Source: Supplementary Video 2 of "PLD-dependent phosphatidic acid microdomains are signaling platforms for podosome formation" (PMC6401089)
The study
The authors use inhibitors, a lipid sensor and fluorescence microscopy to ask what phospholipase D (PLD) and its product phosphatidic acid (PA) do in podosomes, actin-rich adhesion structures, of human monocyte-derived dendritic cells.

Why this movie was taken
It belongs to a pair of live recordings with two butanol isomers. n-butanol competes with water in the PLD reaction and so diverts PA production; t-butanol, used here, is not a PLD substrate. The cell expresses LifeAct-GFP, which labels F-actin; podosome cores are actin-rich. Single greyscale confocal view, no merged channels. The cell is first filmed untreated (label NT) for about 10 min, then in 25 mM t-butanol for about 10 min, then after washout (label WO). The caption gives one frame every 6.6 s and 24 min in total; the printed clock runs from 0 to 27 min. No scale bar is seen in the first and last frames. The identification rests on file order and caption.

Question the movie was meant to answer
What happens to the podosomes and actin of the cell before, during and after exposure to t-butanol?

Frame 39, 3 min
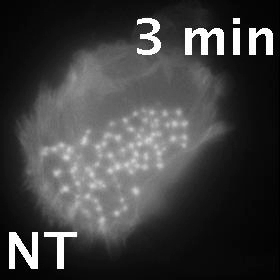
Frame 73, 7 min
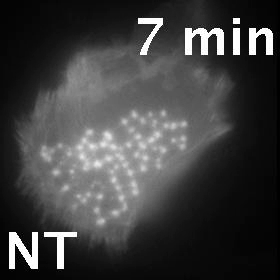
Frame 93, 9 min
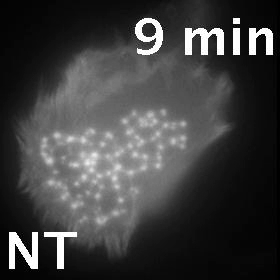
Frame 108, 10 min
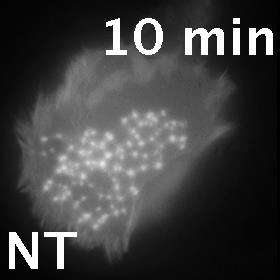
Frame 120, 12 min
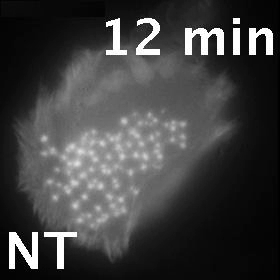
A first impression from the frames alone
One array holds two kinetic populations, and the long-lived one is lost after alcohol. Seen: a short column of cores at the far end occupies nearly the same places from about 3 min, through t-butanol, into early washout. Meanwhile the spiky-margin half clears and refills (notably 7-12 min). During washout this long-stable column loses members stepwise and is gone by about 23 min, while the spiky-margin half keeps turning over and keeps its cores. Inference: sites differ in stability along the cell axis, for example through adhesion-ring maturity, myosin tension or lipid supply. If so, the late fall in core number is not just a larger baseline swing, because a different population disappears. The notes record local losses but not this reversal. Delayed solvent effect, slow polarisation and light exposure all remain possible, and stable positions need not mean the same cores lasted.

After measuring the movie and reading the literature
A stable end of a podosome field gives way
In one dendritic cell, adhesion cores at one end outlast the others for about 16 minutes and then become the fastest to disappear, but old cores elsewhere fare no worse than young ones, so a special long-lived class is not shown and the cause is unknown.

The tests that would decide this cannot be run: there is one t-butanol cell, no equally long untreated or mock-washed recording, and no adhesion-ring marker in this movie. Cause is untested.

Podosomes are actin-rich adhesion cores that constantly form and dissolve. The first reader saw a stable column at one end of the podosome field and proposed that it was a long-lived population lost after t-butanol. The column is real. Three cores track from the first frame to frames 188, 200 and 229 and form continuous lines in a kymograph; one track depends on bridging gaps. They vanish one by one.

The reversal is also visible at zone level. The far zone has the slowest turnover before and during t-butanol (6.1-15.9 and 6.4-21.1 min of core-time per loss) and the fastest in washout (3.8-4.9 min), in 8 of 8 tracking settings. The settings reuse one cell and a zone picked after the fact. A matching reversal was absent in 2 of 2 masked movies.

Two populations do not follow. Outside the far zone, old cores survive washout as often as young ones (5/13 and 15/40). Far-zone survival is lower (2/13 against 20/53), but not significantly in any setting (p=0.19-0.43). Link-free occupancy before alcohol shows a less-occupied spiky end, not an unusually stable far end. The pre-alcohol lifetime gradient (rho about 0.3) disappears under strict detection with little gap bridging. Long-lasting cores are scattered along the band.

The loss is near the usual size. A disc of about 2.4 um loses up to seven cores at the far end in 7 min, against six in untreated windows of the same cell and five to eight in Videos 1 and 3. The far zone had already fallen from 22 to 13 before alcohol, and cores return at about 25.5 min. Against this reading, the far tip stays the most depleted area late on (0.18 site occupancy). Frames 205-229 carry a brightness jump and edge bars, but two of three column losses come earlier.

The simplest account is local remodelling, with the field's edge receding and partly returning. Clusters gaining cores on one side and losing them on another are known in human dendritic cells (PMC5062568). What is left as new is a single-cell reversal of zone turnover. The source paper scores cells as podosome-positive or negative; its Figs 1 and S1-S3 neither report nor contradict it.

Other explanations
1. Two distinct kinetic populations with selective loss of the long-lived one (about 8%). For: zone reversal 8/8 settings; 12/14 far cores survive t-butanol, then 2/13 survive washout. Against: far-versus-rest washout survival p=0.19-0.43; old cores elsewhere not selectively lost; site occupancy not special; no movie repeats it.
2. Delayed t-butanol or washout-flow effect on the far edge (about 15%). For: loss quickens near the WO label. Against: earlier untreated decline, re-entry; 1 cell, no mock wash.
3. Polarisation or slow shape change, a specific form of the best explanation (about 25% within its 65%). For: the right-upper boundary extends, then recedes (66.5 px at f127 to about 53 px at f235). Against: right-lower boundary advances from about 62 to 74 px, left margin still, no clear translation of the field.
4. Focus, illumination, bleaching or repositioning (<10%). For: disturbance at f205-229. Against: neighbours stay bright; two losses precede it.
5. Linking bias: inflates lifetimes of sparse edge cores. For: gap and threshold dependence. Against: residual life and density weakly related (rho 0.11), reversal at all settings.

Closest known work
Nearest: PMC5062568 (passages opened). Human DC podosome clusters shift by formation at the front and dissolution at the rear without cores migrating; it also cites macrophages losing old podosomes in the interior while new ones form at the leading edge. Same: stationary cores, spatially organised gain and loss. Differs: no clear translation here, and alcohol exposure. Left as new: only that, in 1 cell, the slowest-turnover zone became the fastest.
PMC4179490 (passages opened): mouse DC cores live 196+/-23 s on average within persistent beta2-integrin arrays; about 17% of sites are reused. Differs: some cores here last >=19 min, but species, substrate and detection differ.
PMC1885947 (passages opened): quotes DC podosome half-life of 30 s to 5 min; integrin ligands stabilise. No within-cell map in the passages read.
PMC10202956 (passages opened): oscillation waves in clusters, not loss.
Searches 21, 22, 25, 30-32 surfaced no report of this reversal.

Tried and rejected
First analysis script crashed and was rerun. Looser-region results, including far 0/6 (p=0.09-0.17) and old elsewhere 7/18, include label-edge spots and are replaced by the polygon results. Dropped as circular: 'whole-movie cores all survive', because they were selected by survival. Residual life is not locally clustered in the main movie (0.05, p=0.27), nor in Videos 1 and 4, but is in Video 3 (0.23, p=0.017; 0.25, p=0.003). Age-specific hazard is 0.28/min at 2-4 min, 0.10 at 8-12 and 0.13 at 12-20 (gap 4): young cores die faster, which is compatible with heterogeneity but also with tracking noise; no two-component fit was made.

